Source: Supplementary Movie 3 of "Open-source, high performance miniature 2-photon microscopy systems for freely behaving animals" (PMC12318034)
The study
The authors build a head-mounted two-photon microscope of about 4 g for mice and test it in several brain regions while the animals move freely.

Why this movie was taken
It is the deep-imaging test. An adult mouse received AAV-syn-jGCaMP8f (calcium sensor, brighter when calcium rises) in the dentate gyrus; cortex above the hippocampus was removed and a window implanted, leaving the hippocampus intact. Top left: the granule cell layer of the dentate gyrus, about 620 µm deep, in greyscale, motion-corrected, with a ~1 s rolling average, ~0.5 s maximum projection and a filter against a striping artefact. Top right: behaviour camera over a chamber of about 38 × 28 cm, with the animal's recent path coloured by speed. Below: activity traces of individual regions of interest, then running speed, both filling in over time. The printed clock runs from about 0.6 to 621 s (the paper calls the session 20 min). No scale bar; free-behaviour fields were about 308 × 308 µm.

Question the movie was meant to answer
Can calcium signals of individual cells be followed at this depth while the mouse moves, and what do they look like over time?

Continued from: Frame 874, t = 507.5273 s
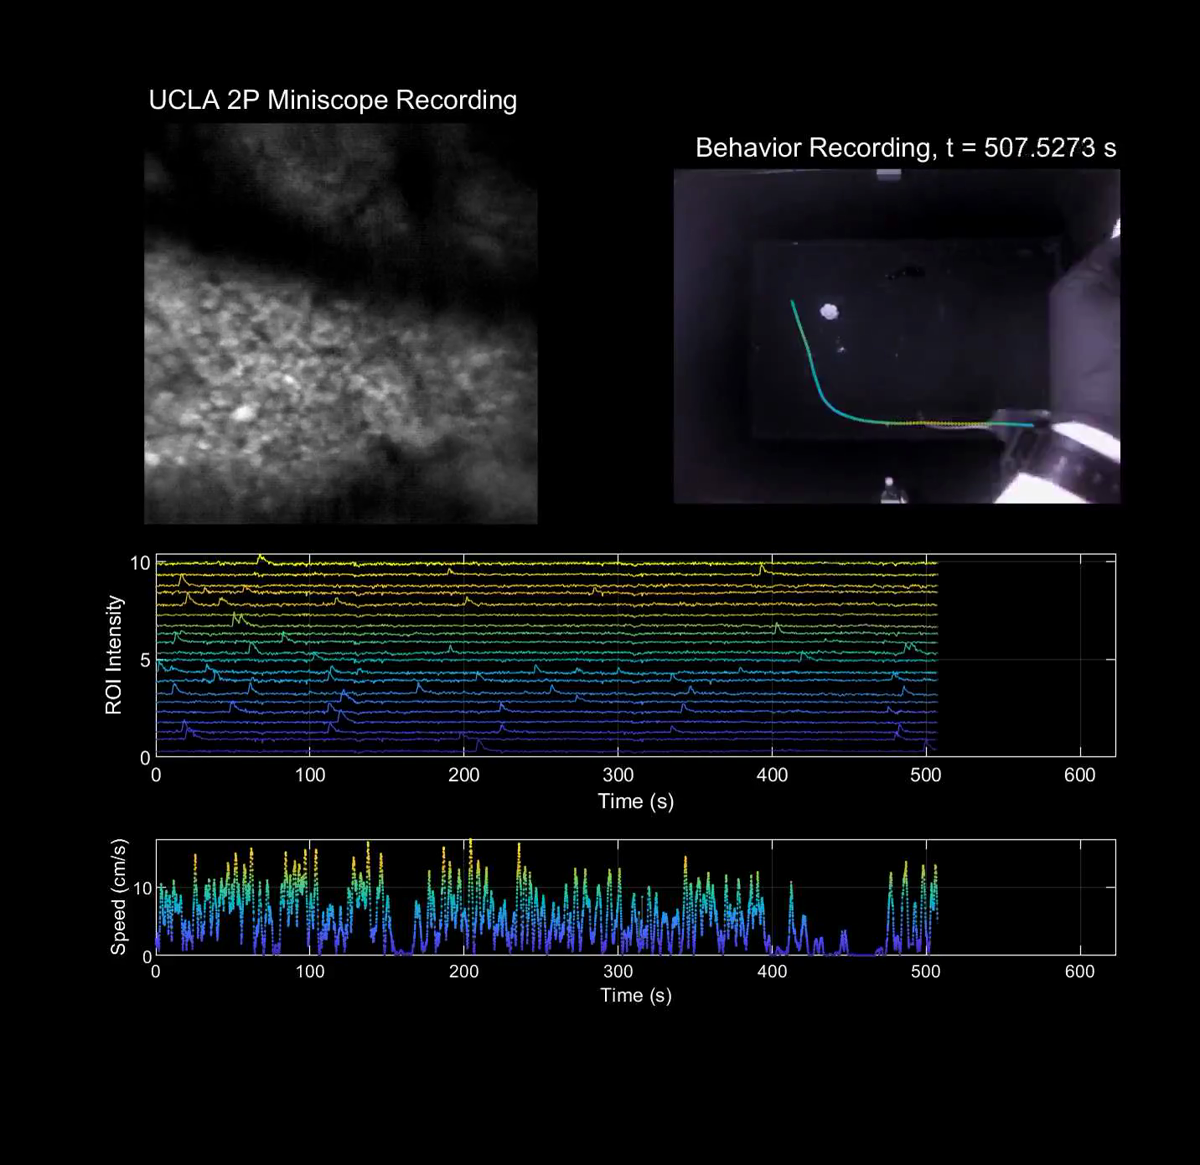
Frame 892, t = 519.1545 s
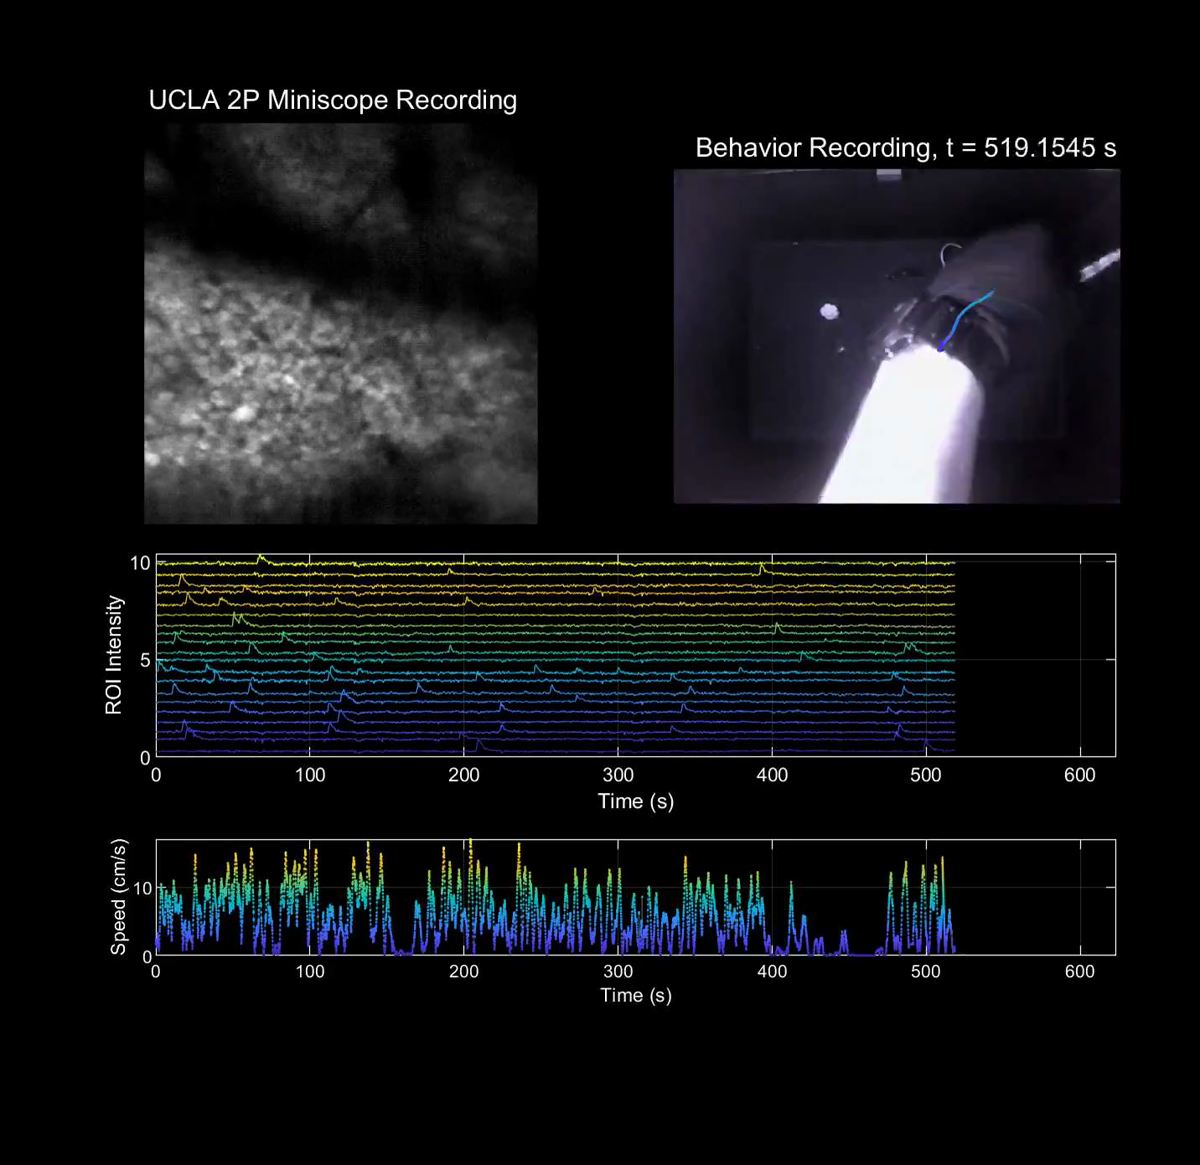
The plotted granule-layer cells stay silent through another full change of pace and close handling. After turning in the corner, the mouse runs along the short side at about 14 cm/s, slows at the far end, then turns into the open middle at about 6 cm/s and nearly stops. None of these phases brings a clear transient, and the lowest trace stays at baseline after its event near 499-500 s.

By the end the experimenter's hand covers the animal, probably to free or untwist the tether. Such handling should raise arousal, so the flat traces weaken the idea that arousal alone recruited cells when movement resumed near 475 s. More probably, a granule cell needs a specific convergence of entorhinal inputs to overcome strong local inhibition. Twelve seconds is short, though, and a response could still follow.

The somata keep their arrangement under the hand, so large tissue displacement is unlikely to be hiding events.

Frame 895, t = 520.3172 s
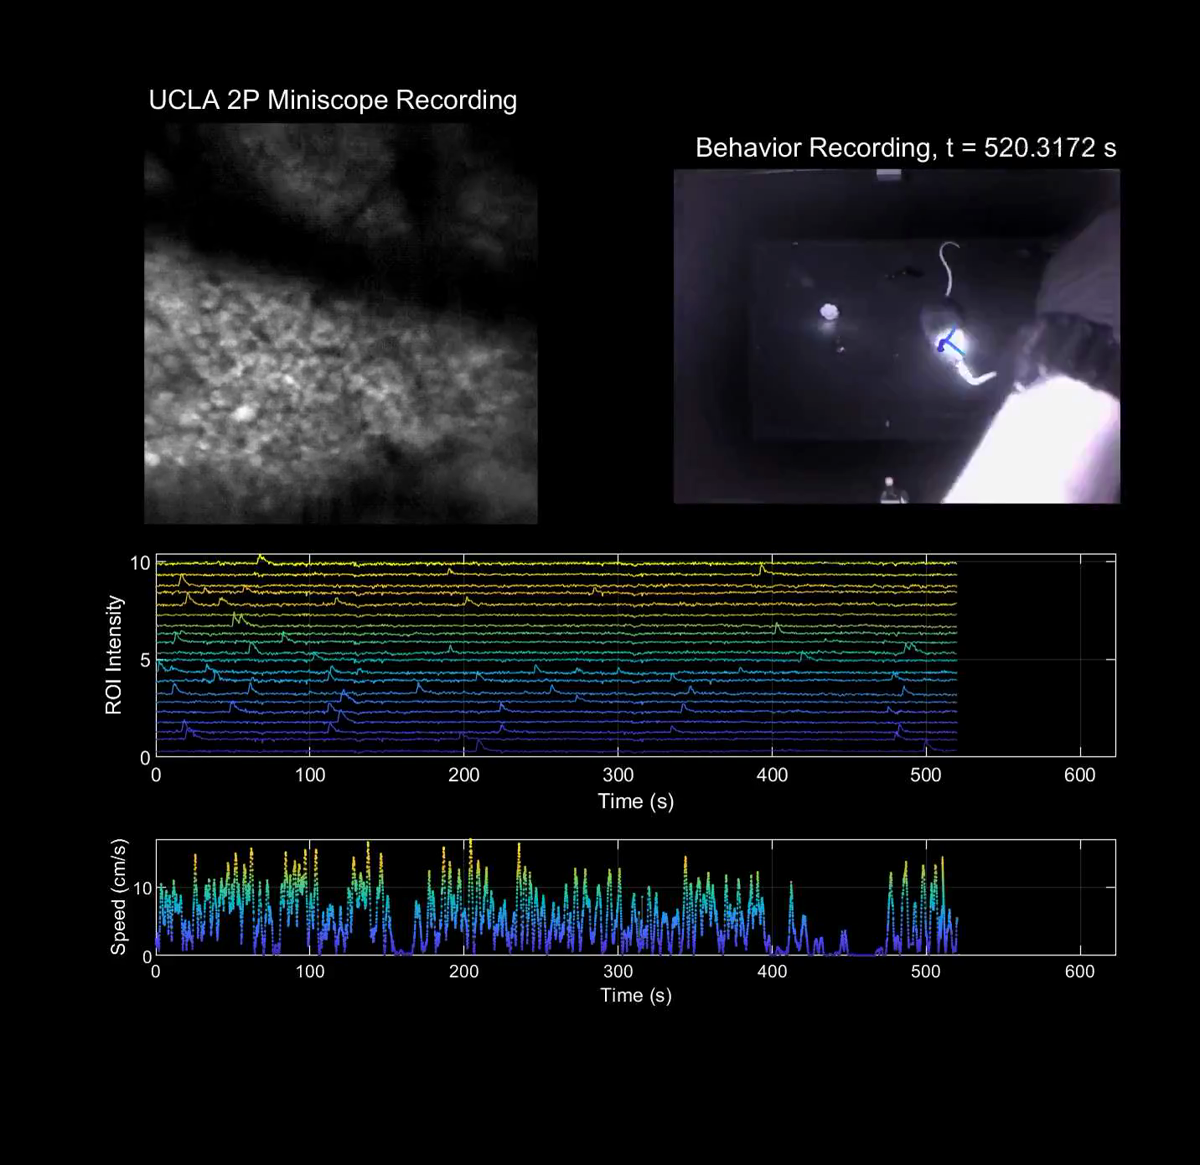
The plotted granule cells remain silent as the experimenter's hand lifts off, so the close handling has brought no clear calcium response so far. Every trace stays near baseline, and no soma newly brightens. jGCaMP8f reports calcium entry quickly, so a strong burst while the hand covered the mouse should have begun to show by now, although the ~1 s averaging could hide one that started in the last moments.

The uncovered mouse is in the open middle, its head shifting a few centimetres sideways at about 5 cm/s. This may be a small reorienting movement or a pull on the tether, and tracking under the hand is uncertain.

Any touch, which the camera does not show directly, and arousal probably did not provide the input needed to overcome local inhibition in these cells, though unplotted cells could have responded. The somata stay in register and the standout cell is unchanged, so tissue displacement is unlikely to explain the silence.

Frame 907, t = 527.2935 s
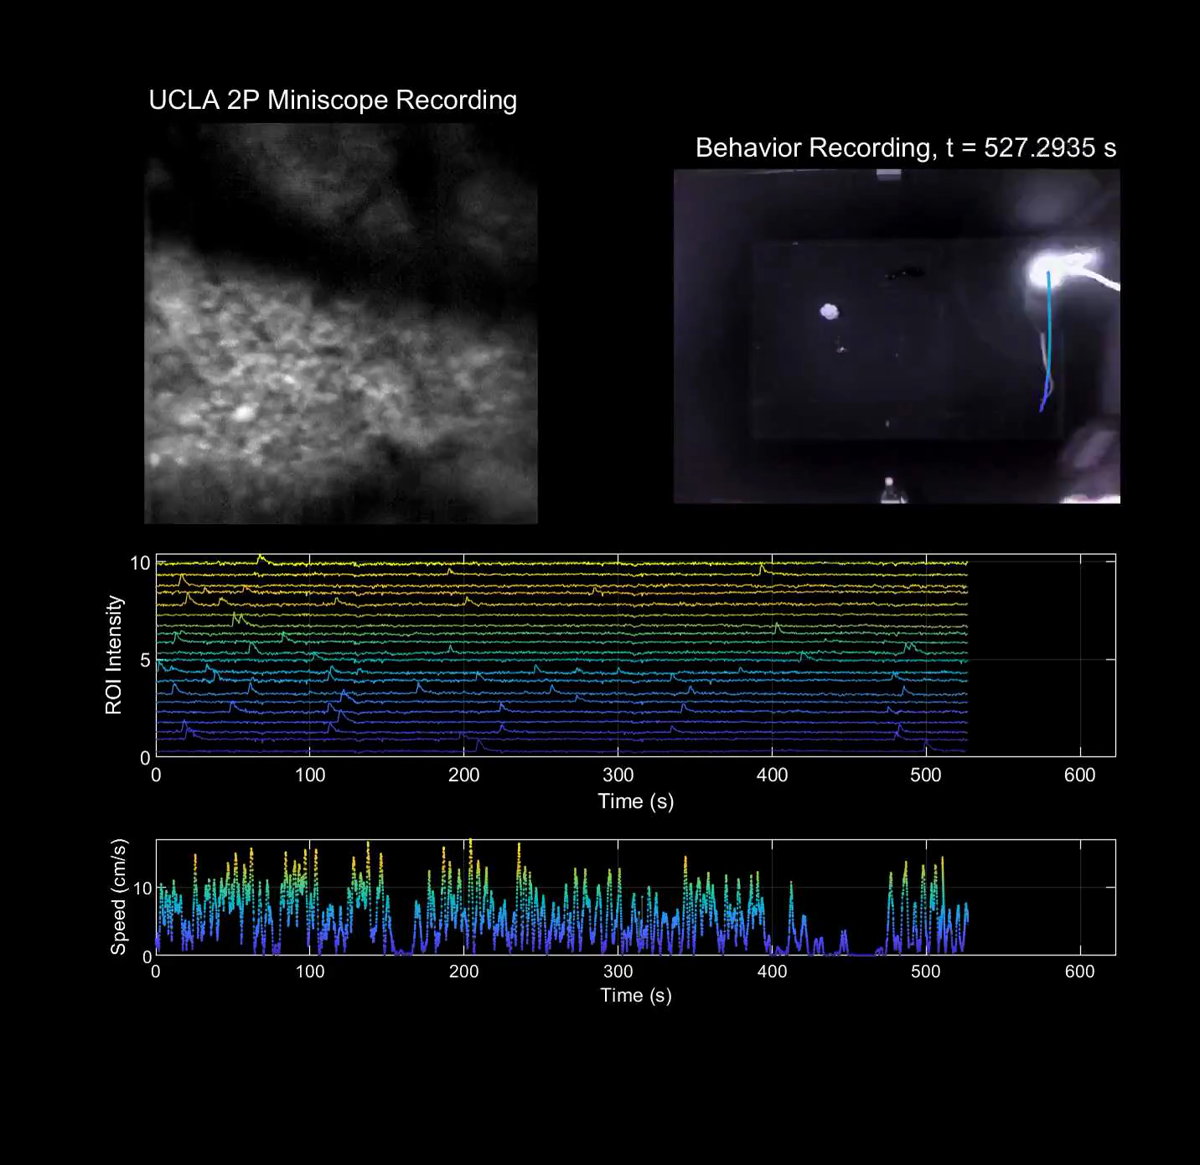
The plotted granule cells remain silent as the mouse leaves the middle, extending the quiet since the event near 499-500 s to about 27 s. The mouse heads to a corner at about 6-7 cm/s and nearly stops beside the experimenter's hand. It then turns and follows the short wall to the next corner, again at up to about 7 cm/s. No trace clearly rises, so the delayed response to handling that remained possible has not appeared in these cells.

This silence resembles the one from about 302 to 333 s, which also occurred while the mouse was moving. Movement therefore looks at most permissive: rest may reduce firing, but exploring does not guarantee it. Probably these positions and headings do not deliver enough coincident entorhinal input to overcome inhibition, although chance gaps are expected when each cell fires only every few minutes.

The somata keep their positions and the standout cell stays bright. During the run the layer brightens by about an eighth and its texture softens, probably a small focus shift, so very small transients could be missed.

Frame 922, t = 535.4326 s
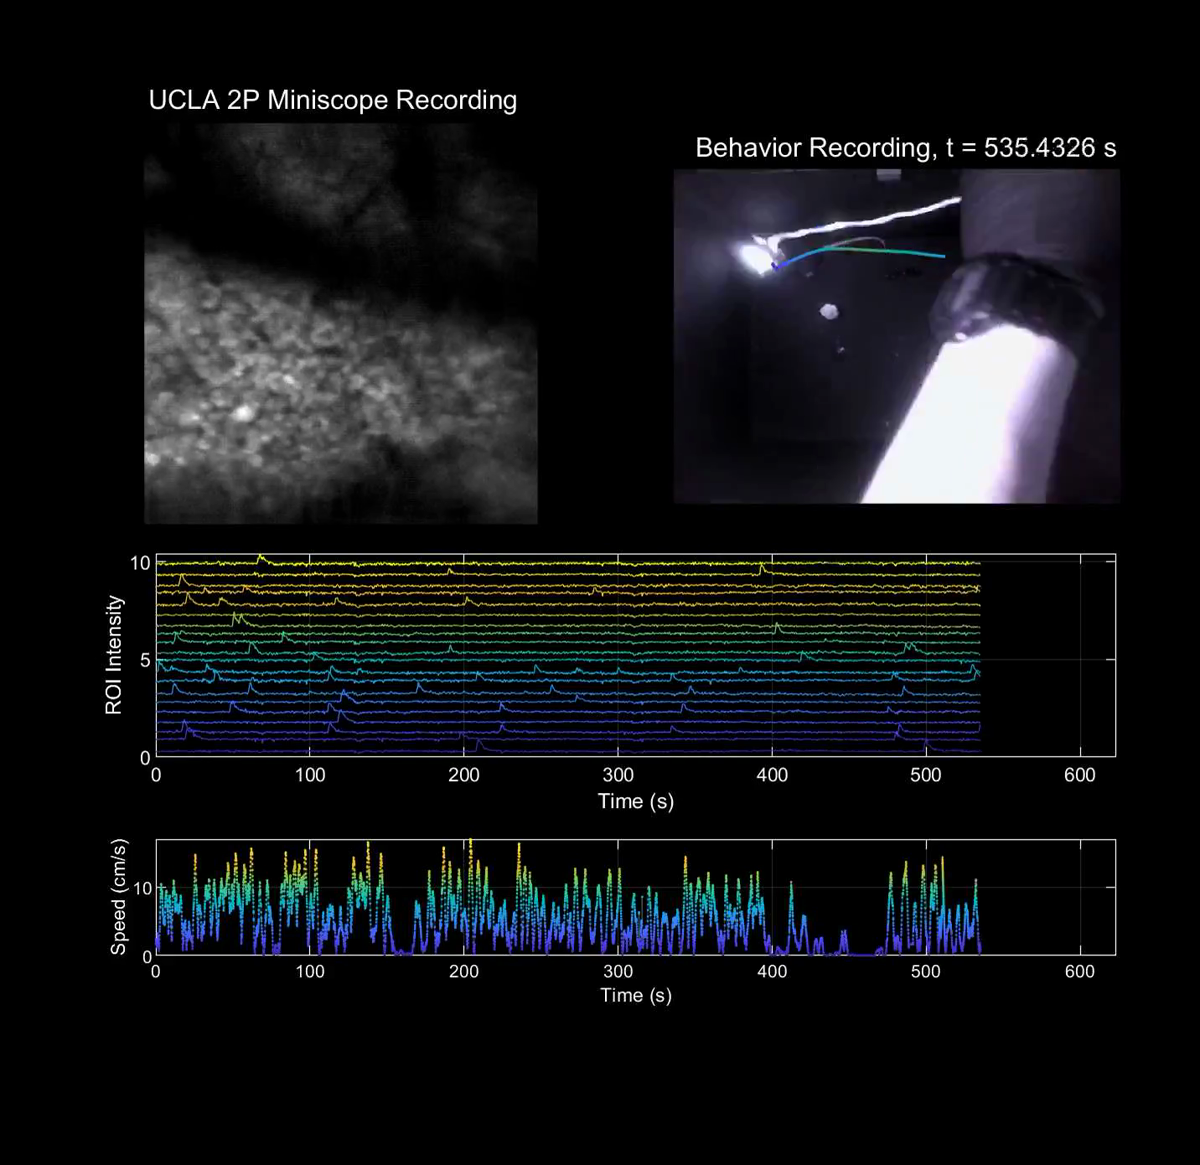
Firing returns to the granule cell layer after about half a minute of quiet. Two cells in the middle of the stack rise in quick succession, near 530 and 532-533 s, and both are already falling. The first fired repeatedly before, including the small event near 380 s. The second belongs to the three cells that rose together near 113 s, and another of those three, near the bottom, is turning up at the very end, too newly to confirm. The same excitable or well-driven cells are again being recruited in sequence. One upper trace also shows a small bump near 533 s, possibly a weak transient.

The first onset comes as the mouse rounds the corner, the second near the peak of its run along the long wall, at about 11 cm/s; the possible later rise comes as it slows at the far side. Specific place or heading input from entorhinal cortex probably drives these cells, rather than speed itself. An arm passed close shortly beforehand, so arousal remains possible, though earlier handling brought no response.

The layer dims by about a tenth from 533 s while its somata keep their arrangement, which probably reflects a slight focus shift rather than lost activity.

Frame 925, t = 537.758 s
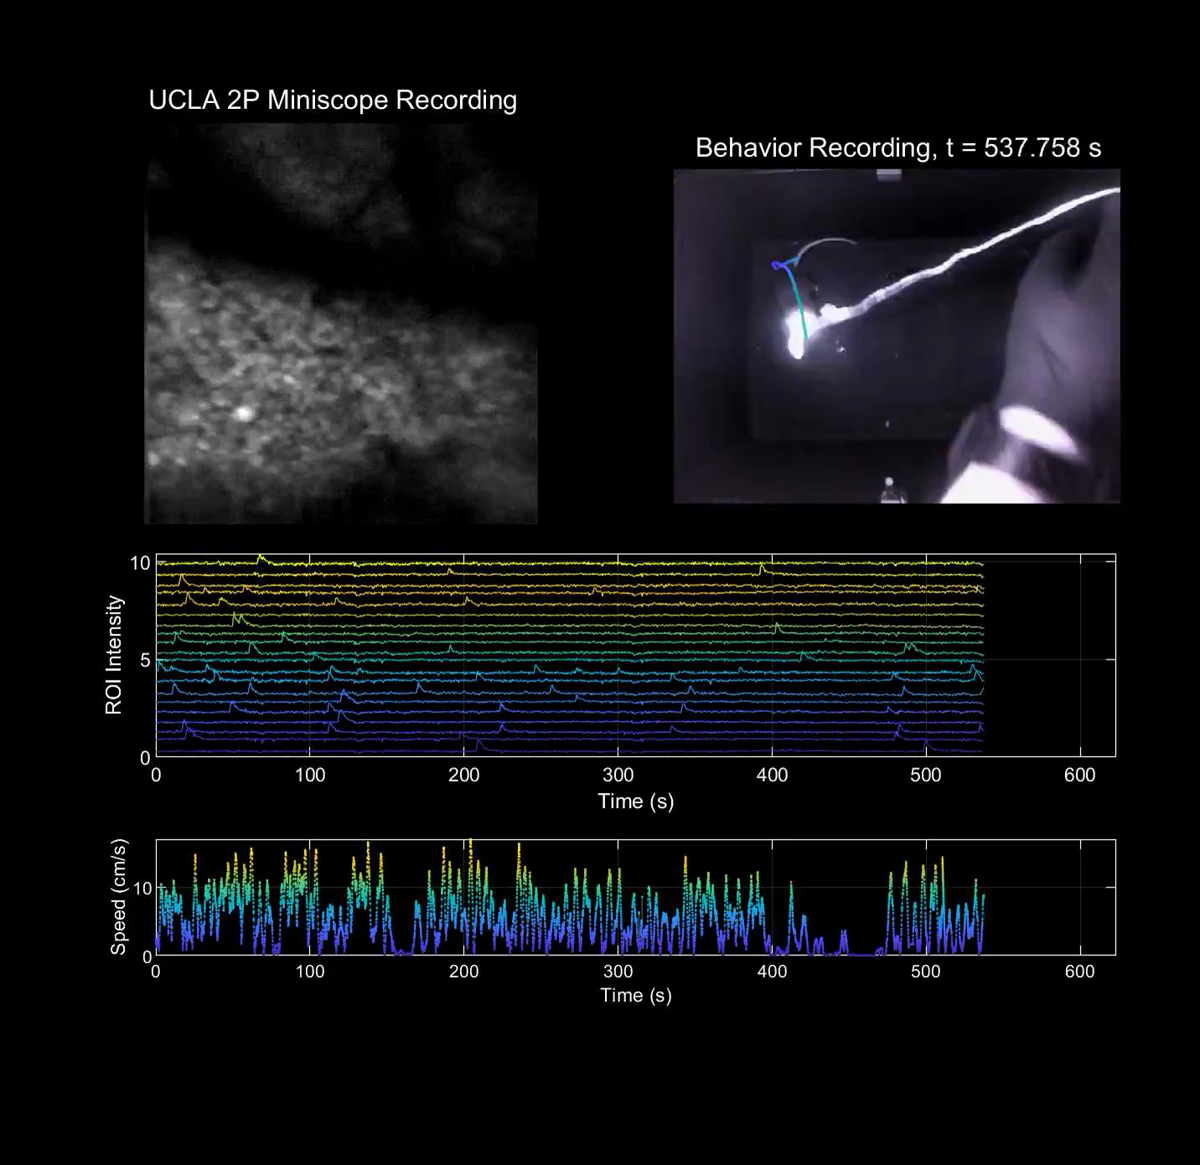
The brief return of firing is turning into a small staggered group in the granule cell layer. The lower cell whose rise was too new to confirm now shows a small transient that peaks near 535 s and starts to fall, about 3 s after the mid-stack cell that also rose with it near 113 and 335 s. The third member of that set, its partner near 113 and 225 s, shows no clear rise, so the set is not obligatory. The two mid-stack cells that fired near 530 and 533 s have come down, and one just below them seems to be rising at the very end, although that onset is still too short to be sure of.

The lower cell peaks while the mouse is almost stopped and turning in the corner; the possible later rise comes as it sets off down the short wall, reaching about 9 cm/s. Recruitment thus spans a run, a pause, a turn and a new run, so slowly shared drive, with each cell crossing threshold on its own inputs, probably fits better than speed. The experimenter's arm stays close, leaving arousal possible.

The whole layer is now about a fifth dimmer than at 530 s and several silent traces dip together. Its somata have not shifted sideways, so a change in depth of focus is the likely cause, and weak transients could be hidden.

